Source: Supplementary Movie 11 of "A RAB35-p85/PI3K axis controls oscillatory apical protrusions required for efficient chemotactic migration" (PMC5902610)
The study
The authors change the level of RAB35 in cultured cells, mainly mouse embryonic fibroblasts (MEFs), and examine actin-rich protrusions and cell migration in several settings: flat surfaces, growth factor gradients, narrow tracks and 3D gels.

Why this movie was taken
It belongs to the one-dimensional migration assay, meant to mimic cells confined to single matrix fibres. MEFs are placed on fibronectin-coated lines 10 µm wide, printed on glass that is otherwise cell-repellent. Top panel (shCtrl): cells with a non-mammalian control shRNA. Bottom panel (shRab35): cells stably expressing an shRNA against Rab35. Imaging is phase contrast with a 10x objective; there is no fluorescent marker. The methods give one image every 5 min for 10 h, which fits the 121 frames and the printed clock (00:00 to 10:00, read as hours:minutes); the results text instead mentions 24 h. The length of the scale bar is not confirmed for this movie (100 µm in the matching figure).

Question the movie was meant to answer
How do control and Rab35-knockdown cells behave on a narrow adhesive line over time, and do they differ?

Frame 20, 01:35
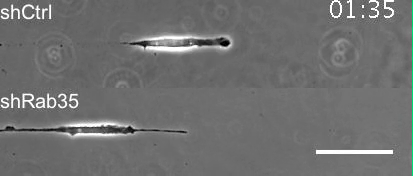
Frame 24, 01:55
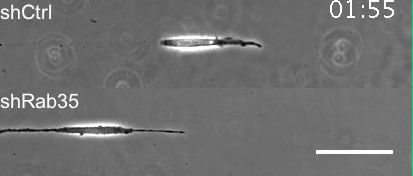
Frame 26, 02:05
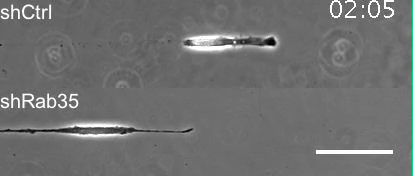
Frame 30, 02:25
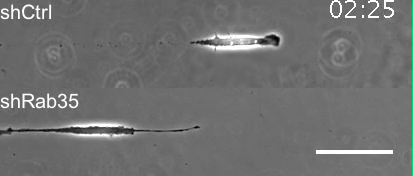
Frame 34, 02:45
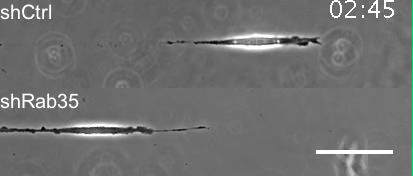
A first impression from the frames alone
The knockdown cell may begin two-sided and polarise only after about four hours. Seen: knobs and thickenings are frequent on the opposite process between about 01:35 and 03:50, when the body hardly moves. That process then becomes thin and smoother, with only occasional knobs (08:30, 09:35), while swellings appear mainly on the front-facing process and the body starts lasting forward movement. Inference: early immobility may be a tug-of-war between two active ends, and the later motion a symmetry break. This differs from a permanent anchor or weak traction. The hidden far end prevents a firm reading.

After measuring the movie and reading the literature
Knockdown cell pauses, ruffles at back, restarts
One RAB35-depleted fibroblast on a narrow track, already heading forward, pauses for about two hours while small bumps appear on its rear process and then moves on; this is not a cell that polarises only after four hours, but whether the rear activity helped to hold it back cannot be told from one cell whose rear end is cropped out.

First, the limits. This is one knockdown cell with its rear end cropped out. No force or Rac/PI3K reporter exists, and my own preferred account was not significant when tested in independent windows.

A fibroblast on a narrow line can push only at its two ends. The first reader proposed that this RAB35-depleted cell begins with both ends active, is held still by them, and polarises after about four hours.

The rear activity is real. Knobs on the process behind the body are sparse in the first two hours, rise about three- to sixfold between two and four hours, and almost vanish after five, at several thresholds. The rear process thins. The body nearly stops (0.4 µm/h, frames 27-46) and then runs at 17 µm/h (frames 46-58).

Late polarisation does not fit. In 3 of the first 3 half-hour windows the body moved forward at 7.8-15.6 µm/h while the front tip extended at about 30 µm/h. Direction was set before the pause. Front knobs peak in the same hours as rear ones, so this is not a clear seesaw. One of two stalls, frames 87-101, has no visible rear knobs.

A milder tug-of-war stays open. Rear knobs occur in 4 of 5 slow windows and 3 of 15 faster ones. Knobs at the crop edge accompany the onset of the pause, though a similar level earlier accompanied movement. Near-body knobs stop as the body restarts, while crop-edge knobs outlast the restart. The per-frame correlation is weak and disappears in the near-body window.

Stepwise crawling, front first and body after, is my leading account at about 40%. The tip extends in 5 of 5 slow windows but also in 9 of 15 faster ones, and only one of three moving phases shows a waiting tip. A rear adhesion letting go is also possible.

The line control re-extends its rear while still advancing, and slows as it does so; this shows that rear activity is not unique to the knockdown, and does not rule out an opposing pull. In Movie 10, the one knockdown cell followed has swellings on both processes, but its small shift begins before the side balance changes.

The paper reports slower, less persistent motion and more direction changes, and shows this cell in Fig. 6a without analysing its ends. Switching between spread and moving states and protrusion competition on 1D lanes are known. What is new is one more example. Uncropped recordings of many cells, scoring both ends, would decide.

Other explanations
1. Rear activity opposing the front (tug-of-war) during the pause, about 25%. For: 4 of 5 slow v 3 of 15 faster windows have rear knobs; near-body knobs end as the body restarts. Against: second stall without rear knobs; restart with crop-edge knobs present; 3 of 15 faster windows have them. The stronger version, that polarity first arises at about 4 h, is about 5-10%: the cell moved forward in 3 of 3 opening windows.
2. Rear adhesion letting go at about 3.8 h, about 20%. For: abrupt restart, rear body edge at x 62-67 in frames 41-49, then 73. Against: no recoil seen, rear process stays long; no traction data.
3. Measurement artefact, about 5%. Against: only pixels connected to the process counted, several thresholds, drift at most 0.3 px. Floating debris crosses some frames.
4. Other or chance in one cell, about 10%.
RAB35-specificity is untestable here. The one control in this movie re-extends its rear by about 24 px by eye (tracker 34 px, frames 28-32, possibly including line debris) while still going forward. It slows from about 110 to about 50 µm/h as it does so, which also fits rear activity opposing the front.

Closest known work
Nearest: PMC11062138 (opened), review of mesenchymal cells on 1D lanes: spread and moving states, steady or oscillating, with spontaneous transitions, protrusions at both ends most of the time, and protrusion competition. Same: pause and restart with activity at both ends. Differs: MDA-MB-231, many trajectories, no RAB35. Left as new: only that one RAB35-knockdown MEF shows such a pause. It cites Hennig 2020 (stick-slip symmetry breaking on 1D lines), which could not be opened (PMC6941913).
PMC9395190 (opened): fibroblasts with oscillating force dipoles either side of the nucleus; migrating and non-migrating cells differ in lag. Differs: 3D matrix, minute-scale periods.
PMC7407199 (opened): many NCKAP1-null MEFs extend more than one pseudopod and effective migration needs one to dominate. Differs: 2D, other gene.
PMC5436877 (abstract only): model of lamellipodial competition.

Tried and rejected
First strip missed the cell line, redone. Near-body rear knobs and front knobs versus smoothed speed: no relation. Stepwise test in independent windows: not significant. My first statement that the stall clearly precedes rear activity was narrowed: crop-edge knobs appear at stall onset. The segments in a check were chosen after seeing the traces. Front-tip tracking fails in a few frames (e.g. 55, 91) and was median-filtered. Control tail tracking jumps (e.g. frame 73) and may join line debris. Movie 10 body speeds are noisy between bins. The search on RAB35 and protrusion competition returned only the source paper as directly relevant.

